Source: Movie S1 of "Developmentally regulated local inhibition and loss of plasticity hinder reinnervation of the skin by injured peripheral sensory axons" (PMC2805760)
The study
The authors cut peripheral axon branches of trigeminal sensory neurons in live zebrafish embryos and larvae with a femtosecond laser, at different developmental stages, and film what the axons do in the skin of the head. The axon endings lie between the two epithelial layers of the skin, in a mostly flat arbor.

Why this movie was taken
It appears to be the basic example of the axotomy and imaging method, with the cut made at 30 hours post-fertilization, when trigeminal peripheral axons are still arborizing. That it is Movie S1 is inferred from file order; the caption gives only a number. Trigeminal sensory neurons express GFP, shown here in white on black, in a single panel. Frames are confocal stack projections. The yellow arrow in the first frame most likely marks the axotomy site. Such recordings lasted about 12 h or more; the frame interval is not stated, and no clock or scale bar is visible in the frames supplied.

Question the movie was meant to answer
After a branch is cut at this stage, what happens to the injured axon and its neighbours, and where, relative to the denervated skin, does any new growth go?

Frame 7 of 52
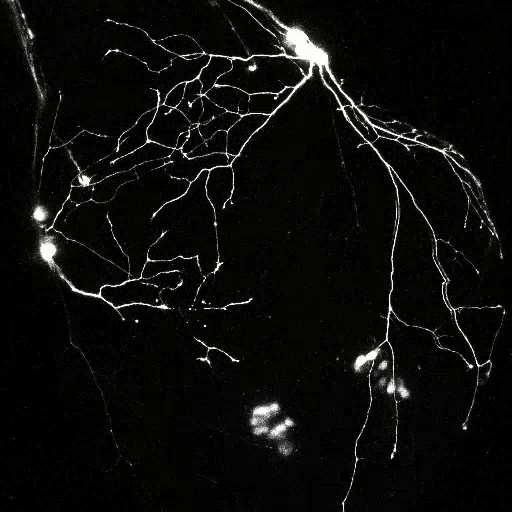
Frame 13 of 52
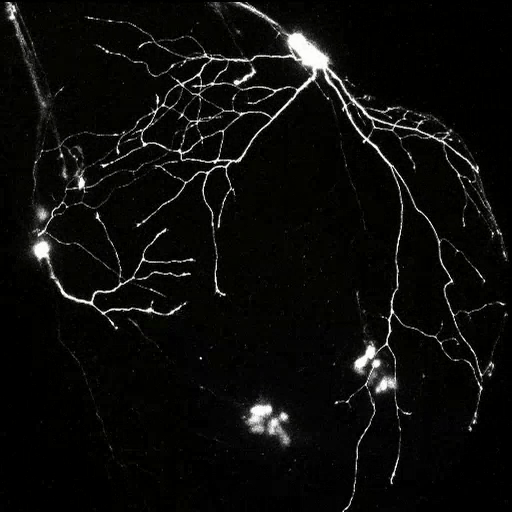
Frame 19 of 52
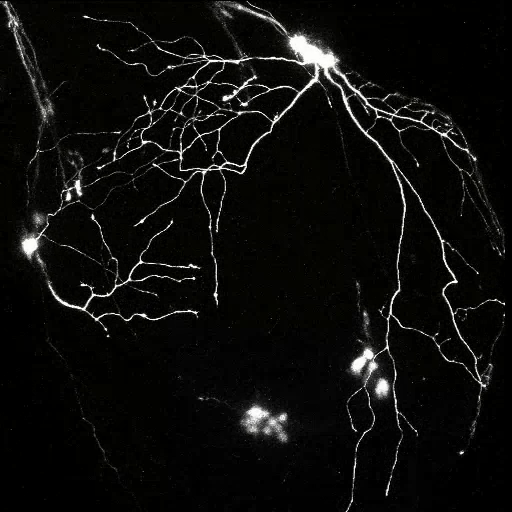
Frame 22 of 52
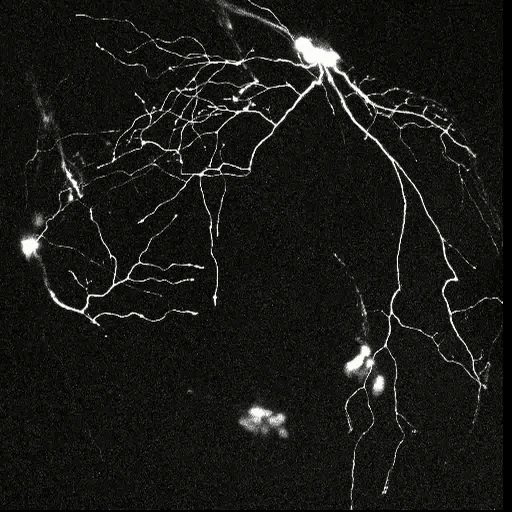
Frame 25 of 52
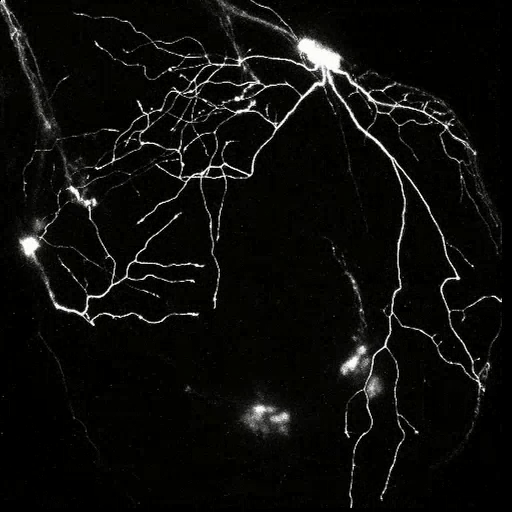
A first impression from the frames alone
Axon tips wait at mirror-image sites, then leave in successive waves. An irregular bright body lies under each arbor, in line with a hazy process running in from the hindbrain side. For many frames each one changes shape and moves only a little, which looks more like an exploring growth cone than a soma. A growth cone leaves toward the deep bright cells on one side around frames 37-38, with a fainter counterpart on the other. Later ones leave in a different direction toward the other side (frames 42-52) and meet. Growth cones slow and enlarge at choice points in other systems; two matched pauses followed by two different exit routes would suggest a staged decision, with early axons taking one route and later ones another. This is an inference from projections.

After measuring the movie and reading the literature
Brain axon tips linger, then exit two ways
Under the skin nerves of one zebrafish embryo, axon tips gather at roughly matching spots on both sides of the brain; on one side a tip leaves toward the front, and later another crosses over and meets a tip coming from the opposite spot.

First, what is missing. No stack, soma tracing, photoconversion or uncut control was available, and my numerical comparison of spots with cell bodies failed because the control windows clipped or lost their targets. The neuron type and any staged decision are therefore untested.

What is seen: in a movie made to follow a cut skin axon, a hazy tract on each side ends in a bright irregular body medial to the trigeminal ganglion (2 of 2 sides). On the far, uninjured side a knob extends, forks and partly withdraws, a second tip arrives from frame 17, and a lobed body forms and stays within about 9 px in frames 26-37. The near spot changes shape around one place until frame 50. This looks like growth cones, not somata, but the case rests on morphology.

Two routes out follow. On the far side one axon heads rostrally from frame 35 at 23-25 px per frame and joins a bundle that anterior deep cells had been growing the other way since about frame 9. The first reader missed that counter-growth. From frame 42 another far axon grows medially and crosses; in frame 50 a tip leaves the near spot, and they meet in projection in frames 51-52. That is one meeting. The near side also shows a faint rostral axon in frames 35-48, but its origin is hidden, so rostral-before-medial is firm on 1 of 2 sides.

Against the reading: the far spot is absent from frame 1; a dim remainder stays to frame 51; new axons keep arriving, so the waiting and leaving cones may differ; the crossing cone does not slow only at the midline; the spots are only roughly mirror-image.

Of five other movies, one (file 03, 30 hpf) repeats the lingering tip, clearly on 1 of 2 sides; none repeats the two exits. At 78 hpf a settled arbor lies at a similar place, so the spots may be early target zones. Files 04 and 08 lack the bodies but are sparsely labelled; 06 is too crowded.

The source paper's text and Figs 1-3 do not report this, and Fig. 1 crops most of it out. Fig. 4 was not opened (78 hpf experiments by legend), and supplementary documents were not supplied. The nearest opened paper images chick growth cones changing shape and pace at the floor plate; dorsal sensory crossing is known in mouse cord. What remains new is the place, the far-side order and one meeting of opposite tips: a new case of a known kind in one embryo.

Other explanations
1. Cell bodies (about 8%). For: compact and bright early; near-spot overlap between frames no lower than a soma's (weak control). Against: forking, retraction and emerging axons.
2. Early terminal zones where arbors form, with some axons growing on (about 35%, compatible with the growth-cone identity). For: a stable arbor on a branch of the tract at 78 hpf; the remainder left after departure. Against: two axons visibly leave the far spot.
3. Axons entering the imaged depth, giving false waiting or departure (about 15%). For: far spot absent in frame 1; tract haze varies; in file 03 background rises as the spot disappears. Against: tips advance continuously with growth-cone shape.
4. A response to axotomy (about 5%; no uncut control). For: the far spot is first seen after the cut. Against: the near spot is already there in frame 1, and the stronger exits are on the uninjured side.
5. Skin axons rather than brain axons (about 5%). Against: the spots join the deep hazy tract, and the medial axon crosses skin branches without visible reaction; depth is unmeasured.

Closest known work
Nearest opened: PMC8248161 (passages), live imaging of chick dI1 commissural growth cones at the floor plate: pulsed advance, transient splitting, enlargement at the exit choice point, first-exiting axons slower to turn than later ones. Same: growth cones changing shape and pace at a choice point. Differs: chick, ventral spinal midline, ex vivo. What is left as new is the place (paired zebrafish brain sites off the tract carrying trigeminal central axons), the far-side two-route order, and one meeting of opposite tips.
PMC4511845 (passages opened): mouse sensory and spinal inhibitory axons cross the dorsal spinal midline independently of Robo3. Same: dorsal crossing. Differs: spinal cord, mouse, DiI and genetics.
PMC2726581 (passages opened): the axotomy and imaging protocol; returned passages say nothing of central axons.
Abstract only, not opened: PMC3507651 (zebrafish CoPA at the ventral midline), PMC3121664 (Rohon-Beard central and peripheral axons), PMC5749950 (Islet1/2 in olfactory Gnrh3 neurons; only a lead for the deep cells).

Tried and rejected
Area and overlap as a soma-versus-tip test: failed, because control windows clipped the near soma and the deep cells drifted out; near-spot areas before about frame 24 discarded. Midline-specific slowing: rejected, since equal 15-px steps occur after the midline and the midline estimate is uncertain. Rostral tip after frame 39: discarded. Near-side rostral exit from the spot: not shown. File 03 departure: a bilobed body appears medial and caudal in frames 33-37 as the spot fades, but no link is visible and background rises, so not counted; a dotted fibre in frames 28-38 has no shown origin in the lower spot. Absence in files 04 and 08: weak, because labelling is sparse and 08 is a transplant with one labelled ganglion.

